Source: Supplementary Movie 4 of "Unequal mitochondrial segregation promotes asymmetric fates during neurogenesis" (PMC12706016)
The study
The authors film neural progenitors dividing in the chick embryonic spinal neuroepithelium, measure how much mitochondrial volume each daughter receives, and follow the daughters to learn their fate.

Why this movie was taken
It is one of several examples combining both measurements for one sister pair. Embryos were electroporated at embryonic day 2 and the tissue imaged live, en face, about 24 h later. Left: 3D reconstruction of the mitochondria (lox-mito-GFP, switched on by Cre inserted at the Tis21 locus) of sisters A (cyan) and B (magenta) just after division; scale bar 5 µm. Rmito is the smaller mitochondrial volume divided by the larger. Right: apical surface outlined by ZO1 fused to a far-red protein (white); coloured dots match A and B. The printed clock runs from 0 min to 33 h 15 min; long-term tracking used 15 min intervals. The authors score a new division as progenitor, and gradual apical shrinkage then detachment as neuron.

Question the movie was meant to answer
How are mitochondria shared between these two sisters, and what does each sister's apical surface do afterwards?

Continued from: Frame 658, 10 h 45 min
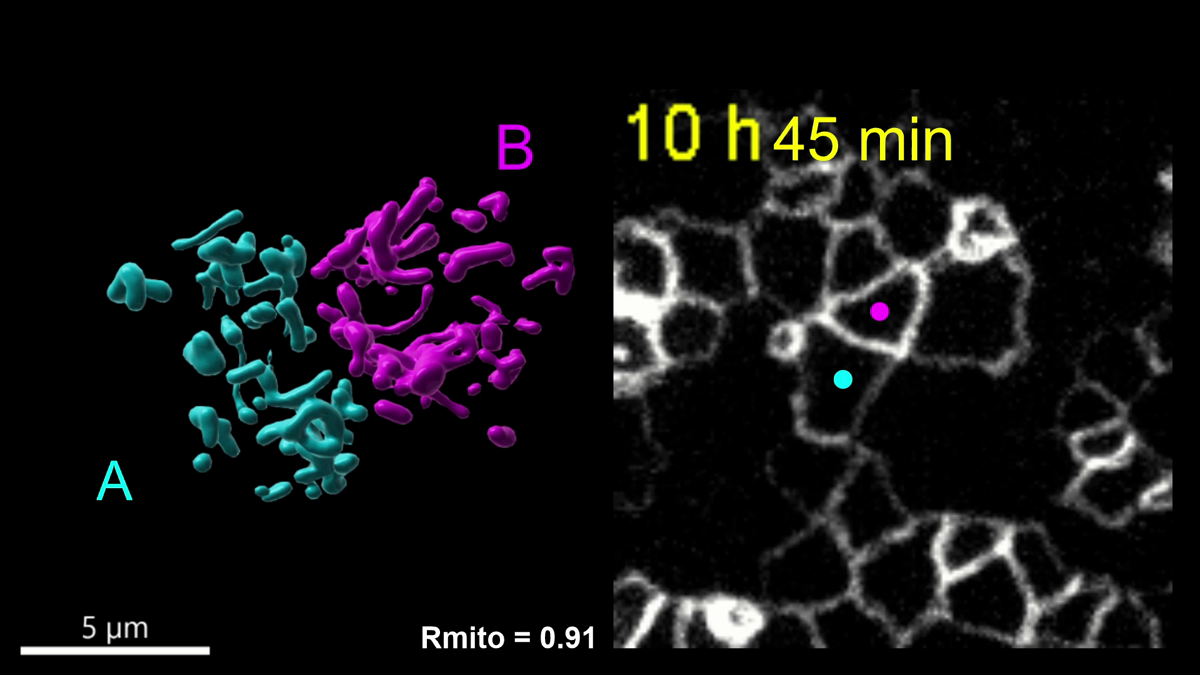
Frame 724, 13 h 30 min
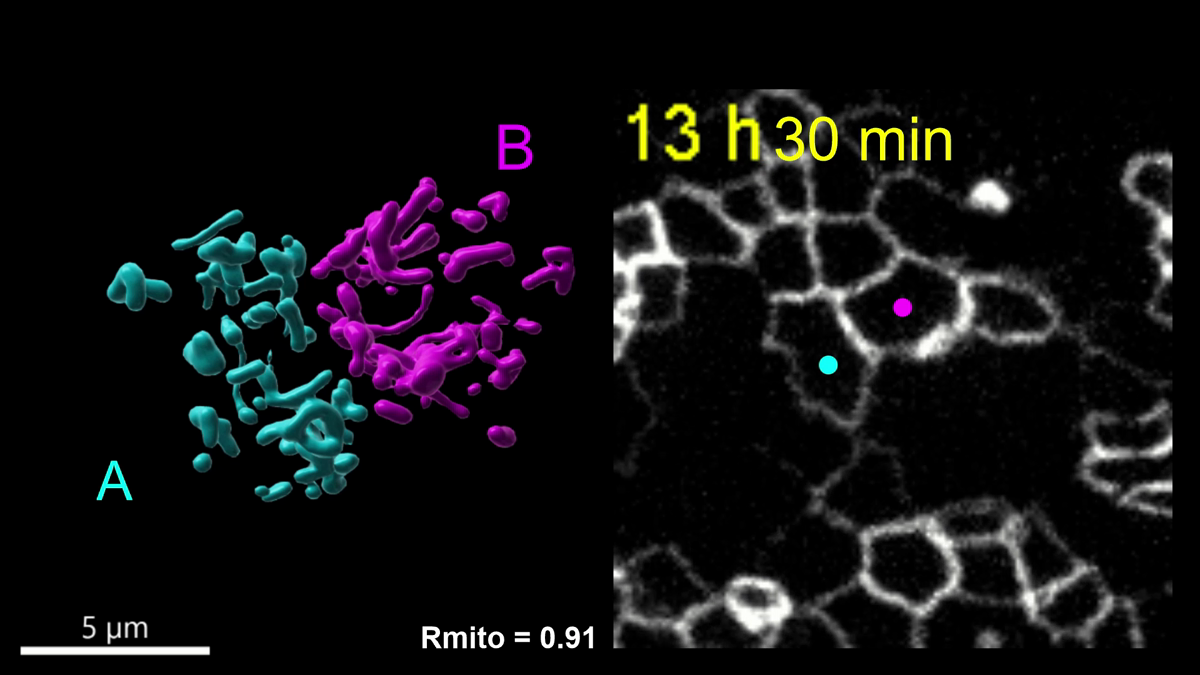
Both sisters expand apically and neither divides or withdraws, while cells around them give up surface. The small cell beside A completes its constriction, dwindling to a speck by 11 h 30 min and losing its ring by 12 h, so it fits the authors' neuronal criterion. A then broadens into the vacated place and meets the labelled cells beyond it, consistent with neighbours sealing the site.

B stays compact until about 12 h 30 min, then opens quickly into a larger polygon, gaining most between 13 h and 13 h 30 min. This coincides with the collapse of its big neighbour: their border blurs at 13 h, and by 13 h 30 min only a small oval endfoot and a dense ZO1 patch lie against B. That resembles B's own state after birth, so the neighbour has probably divided, though a second daughter is not resolved. As when the cell on B's other side divided, B gains surface while a neighbour is pinched.

The bright far-corner ring keeps closing and by 13 h 30 min is an isolated, solid spot, so it too fits neuronal withdrawal.

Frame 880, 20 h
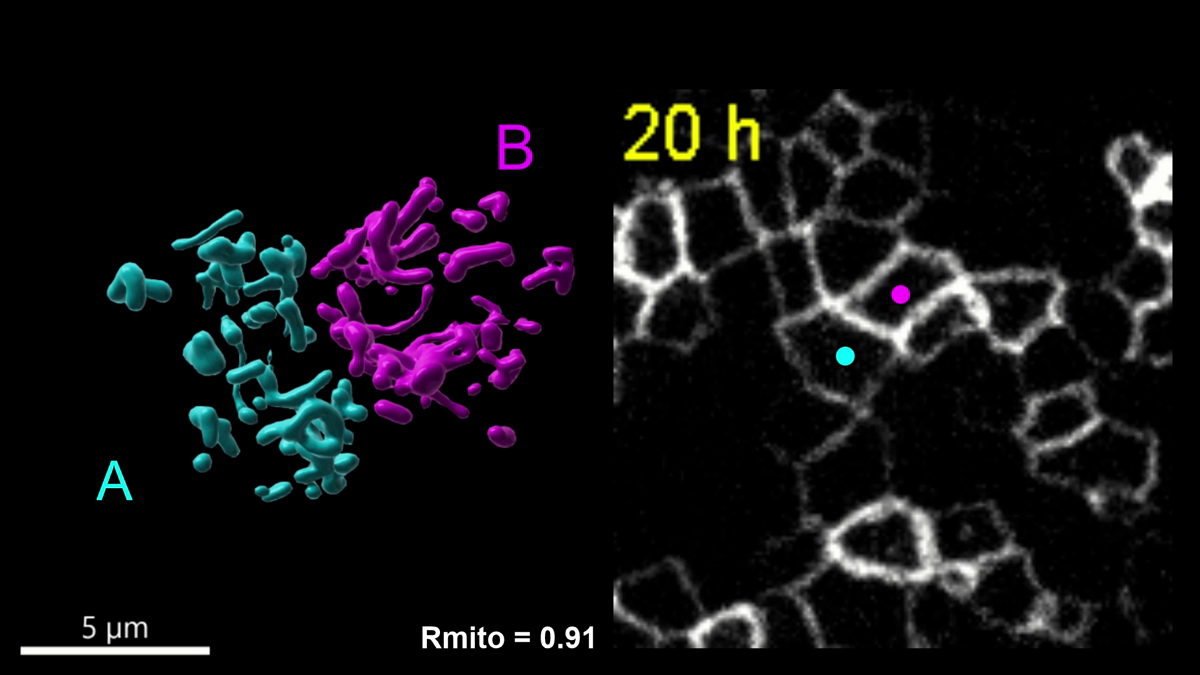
The division suspected in B's big neighbour is now confirmed: its second daughter opens out of the dense ZO1 patch. A small ring appears by 14 h 30 min and spreads by 20 h into a slanted wedge along B's side, while the other daughter enlarges beyond it. This repeats B's own unfolding after birth, supporting the idea that a constricted, ZO1-rich endfoot can be a newborn state rather than a sign of departure.

Neither A nor B divides or detaches. A draws in its irregular tip and becomes a compact polygon; B narrows as the wedge extends, probably yielding some area to it. Their shared border persists. B's outer junction fades and then returns, so it is no evidence of detachment.

The constricted far-corner cell disappears by 15 h 30 min, strengthening its reading as a neuron. Twenty hours without division may suggest a long cycle or cycle exit, but neither sister yet shows sustained shrinkage.

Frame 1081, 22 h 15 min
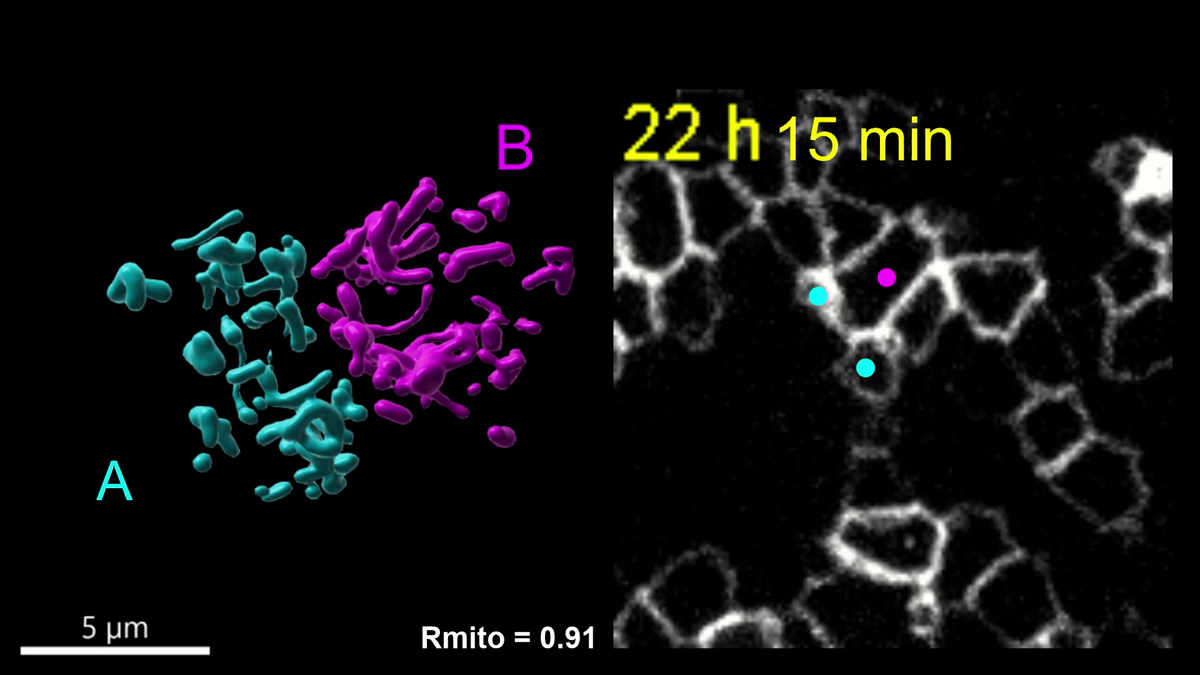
Sister A divides, so it was still cycling and, by the authors' criterion, is a progenitor. At 21 h 15 min A is still one endfoot, narrower and weakly outlined; at 21 h 30 min its whole outline blurs, as the big neighbour's did when it divided, probably because the rounding cell distorts its junctions. By 21 h 45 min two small endfeet replace it at opposite ends of its old border with B, one a dense ZO1 patch and the other a small closed ring, which opens further by 22 h 15 min. Their constricted, ZO1-rich state resembles that of A and B at birth, and both daughters keep an apical foothold.

B has not divided or withdrawn. It gains about a third in area and pushes a corner between A's daughters, probably taking up surface freed as A's apex was pinched.

The absence of division up to 20 h was, for A, a cycle of nearly 22 h rather than cycle exit. That is long beside the 12 h measured in chick neural tube progenitors at a similar stage (PMC6051746), though culture and repeated imaging could slow it. B's fate remains open, so near-equal mitochondrial inheritance cannot yet be matched to equal or unequal fates.

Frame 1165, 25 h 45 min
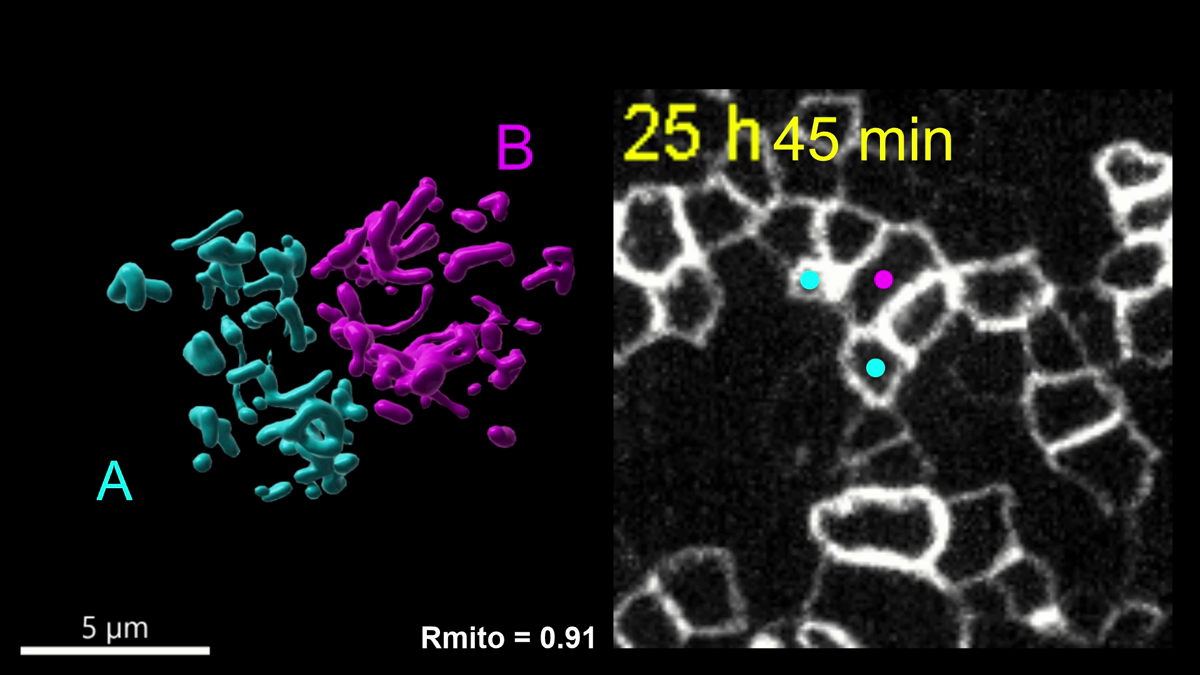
Sister B still neither divides nor withdraws. It keeps spreading until about 23 h 45 min, then yields apical surface, falling to roughly three-quarters of that peak by 25 h 45 min as younger endfeet beside it mature. The wedge-shaped daughter of B's former big neighbour takes on a four-sided outline with ZO1-rich borders, and B becomes somewhat narrower along that side. B keeps a sizeable opening and broad contacts, so this loss could still be a local trade of area rather than the sustained shrinkage of a departing neuron.

A's two daughters settle unequally. The one beside the wedge gains a crisp, diamond-shaped ring by about 23 h 45 min and then changes little, as its junctional belt probably relaxes after cytokinesis. Its sister also opens, to a small round ring at about 23 h 30 min to 24 h 15 min, roughly two hours after birth. It then tightens again, and by 25 h 15 min to 25 h 45 min little opening can be resolved within dense ZO1. The tightening begins before ZO1 brightens across the whole field in the last frame, so it is a real constriction. It could be the start of withdrawal or squeezing by neighbours; B's own early dip warns against choosing yet.

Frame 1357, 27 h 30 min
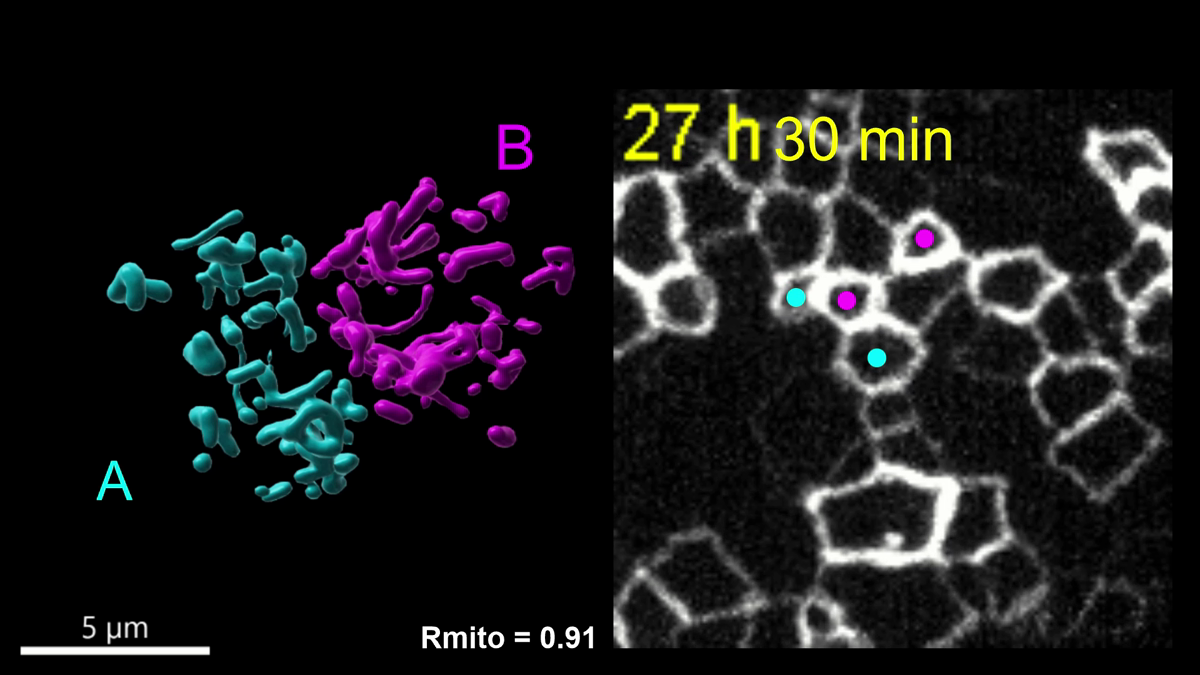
Sister B divides, so both sisters were still cycling and both count as progenitors by the authors' criterion. B is a single open endfoot at 25 h 45 min, and its outline blurs at 26 h, as A's did before its division. At 26 h 15 min two small, ZO1-rich endfeet lie close together in its place; by 26 h 30 min they are apart, at opposite ends of its former surface, and by 27 h 30 min both are clear closed rings, probably as their junctional belts relax.

The wedge-shaped neighbour spreads between B's daughters, then narrows a little as they open, much as B itself moved between A's daughters. A's diamond-shaped daughter also widens and then shrinks slightly. Its constricted sister shows a small opening again from 26 h 15 min, as B is pinched, so its tightening has not led to departure and may have been pressure from the cells around it.

This pair thus combines near-equal mitochondrial inheritance with matching progenitor fates, even though their mother had switched on Tis21. Their cycles differ, at about 22 h for A and 26 h for B, so same fate does not mean same timing. One pair shows an association, not that mitochondria set the fate.

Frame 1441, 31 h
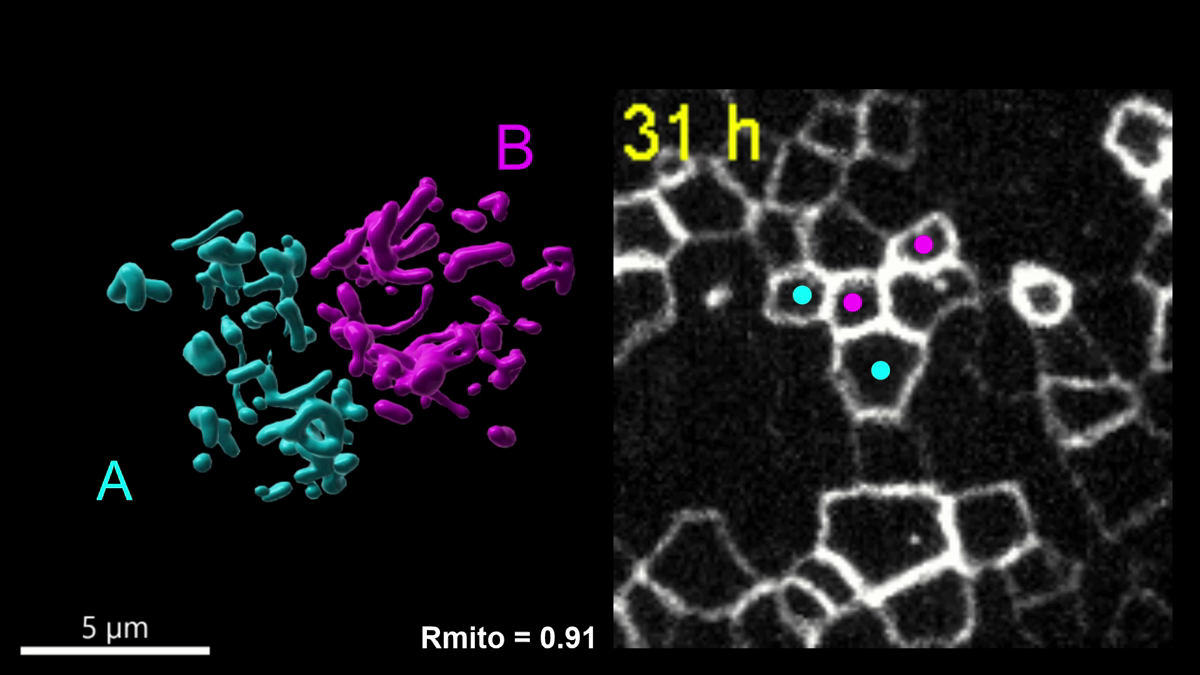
All four granddaughters keep their apical attachments, and A's and B's daughters are now maturing rather than leaving. A's slower daughter, which had opened and tightened again after birth, spreads into a clear, four-sided ring by about 29 h, so its constriction was reversible. B's daughters stay small, but the one between A's two daughters trades its thick, rounded ring for a thinner, more angular outline, probably as its junctional belt relaxes.

A's other daughter gains the most area. The small cell at its far side narrows to a tiny ring by 29 h 15 min and is gone by about 30 h. A's daughter first extends a point toward that closing site, then broadens into a blunt end, consistent with neighbours sealing a neuronal exit.

A second cell, farther out beside A's slower daughter, constricts, loses its labelled contacts and dwindles to a speck by 31 h, also fitting neuronal withdrawal. The bright ring forming beyond B's daughters has a known parent: it is the first-opened daughter of B's former big neighbour, born at about 13 h. It loses more than half its area between 28 h 45 min and 31 h, and after 30 h 30 min it parts from its wedge-shaped sister, which keeps a broad endfoot. This newborn had the larger opening at first, so its early size gives no protection against shrinkage now.

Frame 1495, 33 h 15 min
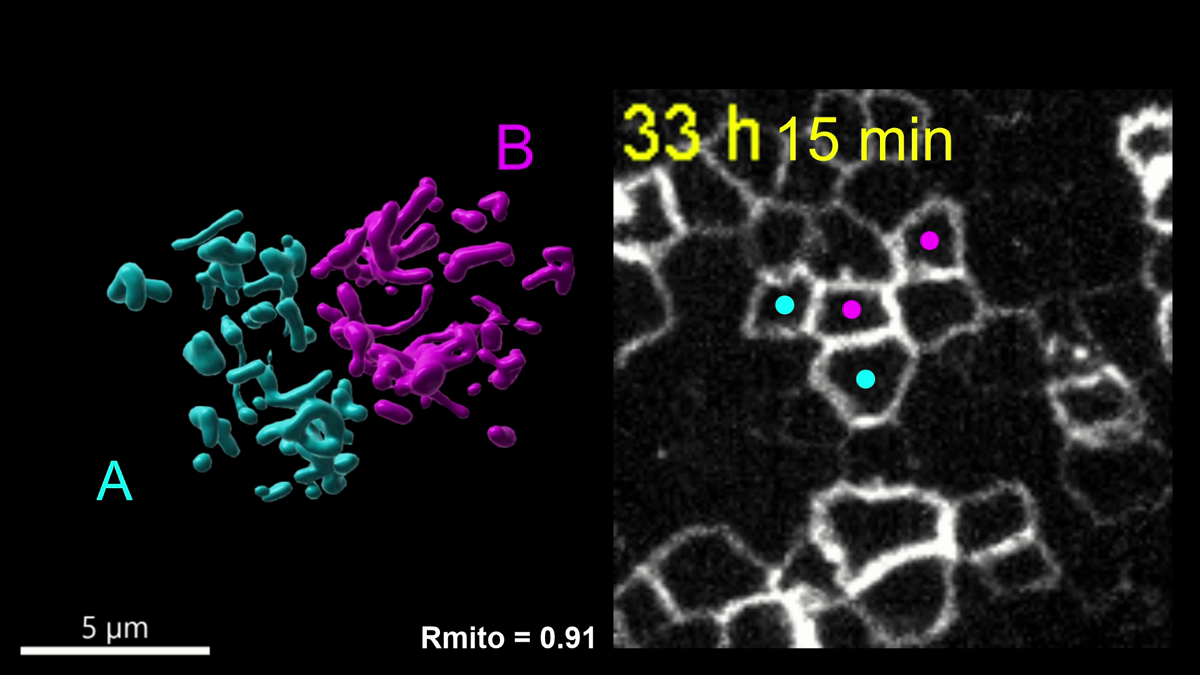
All four granddaughters stay attached as the movie ends, so each sister has produced two daughters that still hold the apical surface. B's daughter between A's pair widens from a small square into a rectangle, and its sister becomes taller, so their newborn endfeet are still spreading. A's larger daughter loses its tapered end and rounds up slightly, with little clear gain in area.

The bright ring, one daughter of B's former big neighbour, now completes what fits neuronal withdrawal. Its opening narrows until 32 h, closes to a dense spot by 32 h 15 min, then breaks into a few specks by 33 h, about 20 h after its birth. Actomyosin constriction probably gathers the junctional belt before the endfoot is released. Its wedge-shaped sister is still attached and undivided, so that division may prove asymmetric, unlike the one that made A and B. The speck beside A's slower daughter also disappears, supporting detachment there.

The sisters' answer stands: near-equal mitochondrial shares (Rmito 0.91) and two progenitor fates. The granddaughters' own fates lie beyond this recording.

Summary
Spinal progenitors divide at the apical surface, and each daughter either keeps its ZO1-ringed endfoot and cycles again or constricts it and leaves as a neuron. Here a mother that had switched on Tis21 shares its mitochondria almost evenly (Rmito 0.91, measured just after division). Apically the sisters start unequal: A has a small ring, while B lies in dense ZO1, begins to open at about 24 min and is a small ring by 42 min. Both stay attached and, through reversals, gain surface by about 10–13 h. B gains fastest when adjoining cells pinch in division, at about 9 h 45 min and 13 h, probably because a dividing cell shrinks its apex and neighbours take up the space. Around them, a small cell beside A constricts and loses its ring by 12 h, as a departing neuron would. A divides by 21 h 45 min and B by 26 h 15 min. Their four daughters reopen their endfeet at different rates, A's slower one with a reversal, and all remain attached at 33 h 15 min.

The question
The sisters receive nearly equal mitochondrial volumes, the poorer holding about 91% of the richer one's, and both divide again, so both score as progenitors. For this pair the movie answers clearly. The opening reconstruction gives the shares; two daughters of A are present at 21 h 45 min while B is still one endfoot; and by 27 h 30 min both of B's daughters have clear rings, with all four persisting at 33 h 15 min. Neither sister shows sustained shrinkage and detachment. In the study's companion example of two neurons, the split is also near equal (Rmito 0.97), so an even split does not by itself mean progenitors. One pair cannot show that equal mitochondria cause equal fates, and mitochondria are not followed after birth.

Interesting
First, a newborn's apical size is a poor guide to fate. B started smaller than A, yet both divided. B's big neighbour divided at about 13 h; its first-opened daughter constricted and was released by about 33 h, while the one first buried in dense ZO1 stayed. A's slower daughter opened, tightened and opened again. The events are clear, the cause a guess; imaging myosin with ZO1 and cutting junctions by laser would test whether contractility or crowding sets early size.

Second, cells intercalate between new sisters: B's endfoot pushes between A's daughters, and a neighbour between B's. A and B themselves kept their border for nearly 22 h. Separation could alter sister–sister Notch signalling. The rearrangement is clear, its function speculative; a Notch reporter could compare separated and touching sisters.

Third, the sisters' cycles differ by about 4.5 h despite similar mitochondrial shares and matching fates, and both exceed the 12 h measured in chick neural tube (PMC6051746). Local crowding, differing cell-cycle control or culture might explain this. The difference is clear in one pair only; cell-cycle reporters across many pairs, compared with Rmito and apical area, would test it.

